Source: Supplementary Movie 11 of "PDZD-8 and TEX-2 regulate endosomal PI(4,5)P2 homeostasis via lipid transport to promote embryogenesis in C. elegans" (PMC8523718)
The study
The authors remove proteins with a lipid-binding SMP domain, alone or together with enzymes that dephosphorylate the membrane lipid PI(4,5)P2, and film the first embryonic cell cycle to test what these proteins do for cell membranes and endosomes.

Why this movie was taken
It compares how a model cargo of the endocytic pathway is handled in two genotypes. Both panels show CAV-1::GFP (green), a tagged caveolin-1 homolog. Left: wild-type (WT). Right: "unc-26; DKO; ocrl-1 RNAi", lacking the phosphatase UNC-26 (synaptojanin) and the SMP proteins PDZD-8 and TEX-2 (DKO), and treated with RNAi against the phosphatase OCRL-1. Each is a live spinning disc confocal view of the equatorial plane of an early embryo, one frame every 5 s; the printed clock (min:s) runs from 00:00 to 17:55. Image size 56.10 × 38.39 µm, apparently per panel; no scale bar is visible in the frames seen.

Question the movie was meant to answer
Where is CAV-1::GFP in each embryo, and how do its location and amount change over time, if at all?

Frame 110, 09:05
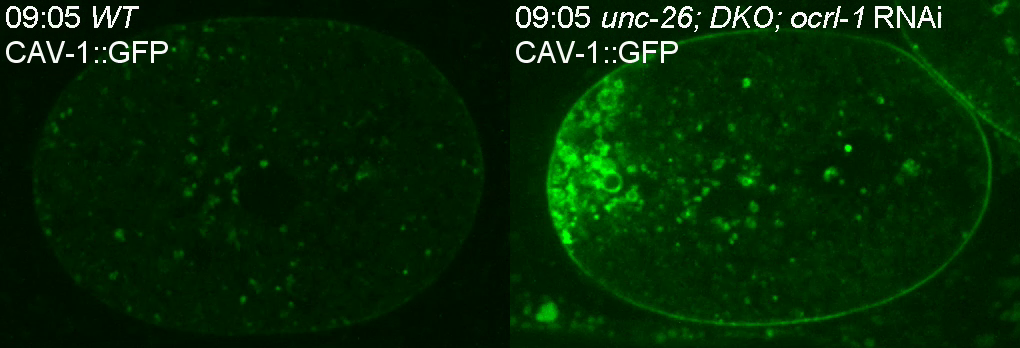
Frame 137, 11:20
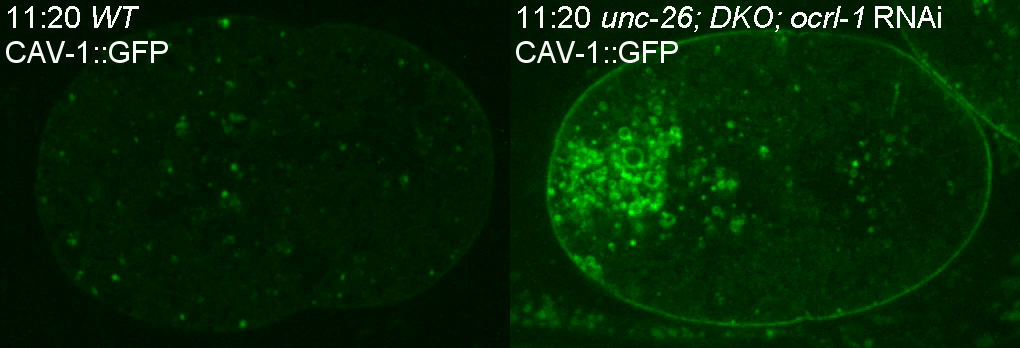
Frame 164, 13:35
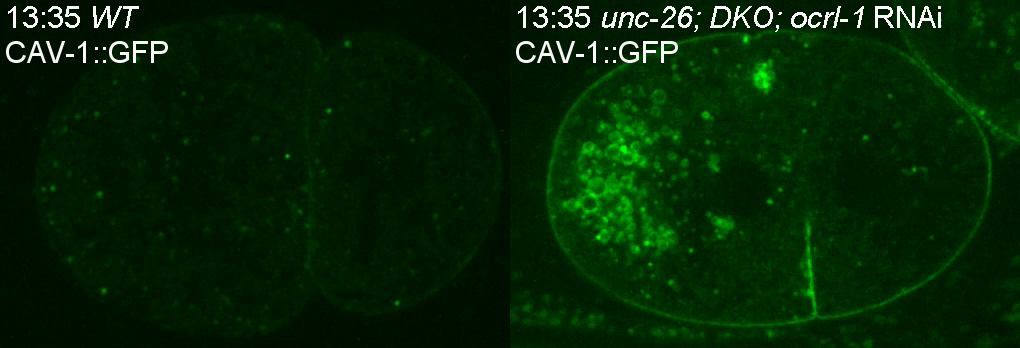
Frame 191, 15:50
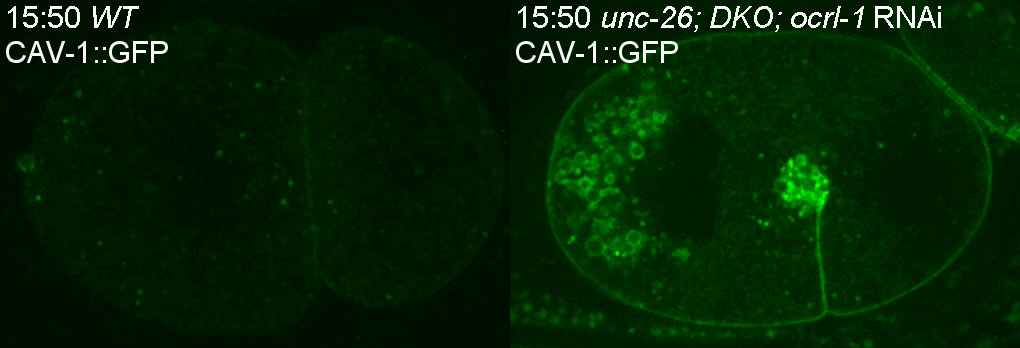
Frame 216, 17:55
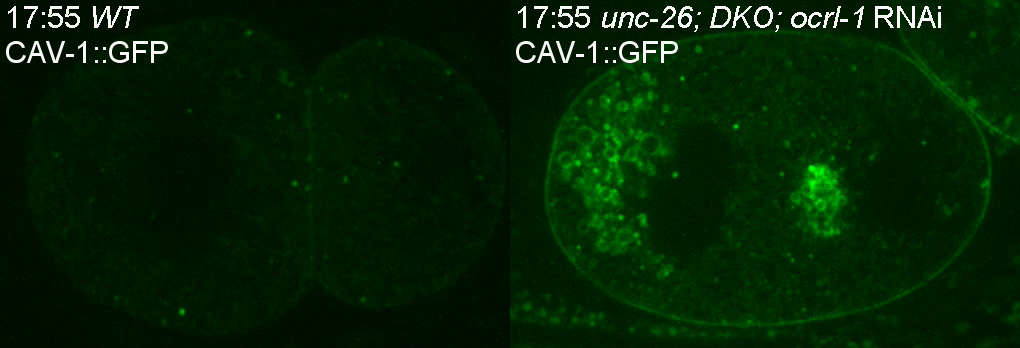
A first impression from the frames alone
CAV-1 vesicles move inward from the side that does not furrow, as if part of the contractile ring closed without its membrane. Seen: the furrow comes in from one side only. On the other side vesicles leave the cortex near 12:55, condense into a tight group by about 13:25 and travel inward roughly 10 µm, meeting the furrow tip by 15:50. No membrane fold accompanies them. Inference: if misregulated PI(4,5)P2 weakens ring anchoring, actomyosin on this side could detach and contract through the cytoplasm, pulling vesicles with it. That would link one-sidedness, the vesicle mass at the tip and the later collapse. Against it, the group starts several micrometres anterior of the furrow plane and only later lines up with it, so dynein transport or cytoplasmic flow also fits.

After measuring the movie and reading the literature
Endosomes gather opposite a one-sided cleavage furrow
In one worm embryo that fails to divide, endosomes collect at the cortex opposite a one-sided furrow and a much larger cluster then moves inward, but nothing shows that a detached contractile ring drags it.

The tests that would settle the cause cannot be run here: this embryo has no myosin, anillin or microtubule marker, and one plane. Everything below about the journey is 1 event in 1 embryo.

In this embryo, lacking PI(4,5)P2 phosphatases and two lipid-transfer proteins, the furrow enters from below and retracts. The first reader saw vesicles come in from the opposite side and proposed that part of the contractile ring had closed without its membrane.

The inward movement is real: a compact CAV-1 group moves 8.1 um in 75 s, while boxes farther right and below the nucleus do not follow. But membrane is involved at the start, as a thread about 2.5 um long and then a small notch. And the cortex is not the main source. Its store drops from about 13k to 0.5k units by frame 159, matching the first small group; the group then grows to 169k, showing large rings and joining the anterior pool. Later it fades almost to background before the mass at the furrow tip brightens, so that they are one object is inferred.

Gathering opposite the furrow looks ordinary. Vesicles stream along both cortices to the equator, as ring-directed flow does. One-sided closure is common but not universal: 2 of 6 control panels. For the inward step I favour, at about 55%, microtubule-based transport plus entry from other planes. The nearest paper opened shows microtubules pulling membrane threads from a weakened zygote cortex. Against this, the thread leans posteriorly, and the group approaches the anterior nucleus only until frame 173, then keeps 8.4 um away and slides toward the furrow. Bulk flow or an out-of-plane furrow remain open.

Against a detached ring, in the 1 same-genotype myosin movie NMY-2 opposite stays on the membrane and none moves in. That embryo lacks the vesicle group, so it is a hint rather than a paired test.

The paper reports retraction and endosome clustering. Its Suppl. Fig. 9a prints a second embryo of this genotype with a dense CAV-1 and RAB-7 mass at the septum tip, while Fig. 8a shows one without. So the endpoint is in print, unremarked in the passages read, in 1 of 2 other CAV-1 embryos. What is left as new is one example of a route to it: a modest case of known behaviour, and no evidence of a ring closing without membrane.

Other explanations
1) Detached contractile ring (first reader), about 8%. For: gathering site near a rough extrapolation of the leaning furrow plane (x~284); final slide toward the furrow; a vesicle mass at the tip. Against: in 1 of 1 same-genotype NMY-2 movie, myosin opposite stays on the membrane in a shallow dimple and none travels inward. That embryo has no vesicle group, so it is not a paired test. Most of the cluster never came from the visible opposite cortex. In Suppl. Fig. 4b (unc-26; QKO; ocrl-1 RNAi, different genotype) the two printed embryos show no anillin band crossing the cytoplasm (stills only).
2) A furrow or membrane sheet mostly out of plane with vesicles on its edge, about 20%. For: notch and strand, signal coming in and out of plane, and Suppl. Fig. 9a, where a mass sits at the septum tip with indentation on both sides. Against: no continuous sheet seen. Needs z-stacks.
3) Bulk cytoplasmic flow around the re-forming nucleus, about 17%. For: the strip at x 270-300 also moves +6 px/frame in 171-178, and the group skirts the nucleus at constant distance. Against: boxes farther right and below do not move with it.
4) Artefact alone: rejected for the motion, but focal-plane change explains much of the apparent condensing and merging.

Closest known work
PMC8523718 (source, opened): prints the endpoint in another embryo (Suppl. Fig. 9a) and the retracting furrow; the route is not described.
PMC2924899 (opened), nearest: partial NMY-2 loss gives microtubule-dependent membrane invaginations pulled toward spindle poles. Same: threads pulled from a weak zygote cortex. Differs: anaphase, mainly posterior, no endosome cluster or phosphatase loss.
PMC10709429 and PMC12013513 (opened): normal one-sided closure and ring-directed flow. Differs: lagging edge later furrows, no vesicle group in the passages read.
PMC5552355 (opened): dynein carries single RAB-5 endosomes inward during centration; other stage, no cluster.
PMC6408333 and PMC11050551 (listings only): PI(4,5)P2 on aberrant vacuoles and cytokinesis; ring anchoring in fly spermatocytes. Not opened.
Left as new: one example of the route, from gathering opposite the furrow to inward movement.

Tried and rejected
Group as one conserved object: rejected. Cortex as its main source: rejected, 13k against 169k. One-sidedness as proof of detachment: rejected, 2 of 6 control panels are one-sided and so is wild-type ocrl-1 RNAi in Suppl. Fig. 4a; but the other 4 of 6 furrow from both sides, so one-sidedness is ordinary, not universal. Straight transport to the anterior nucleus: fits only frames 163-173. The WT panel has too little CAV-1 for a like-for-like test; its bottom edge leads and both sides furrow. Tip trace failed at 176-184. Searches found no detached ring constricting in cytoplasm in this organism, an absence from a limited search.

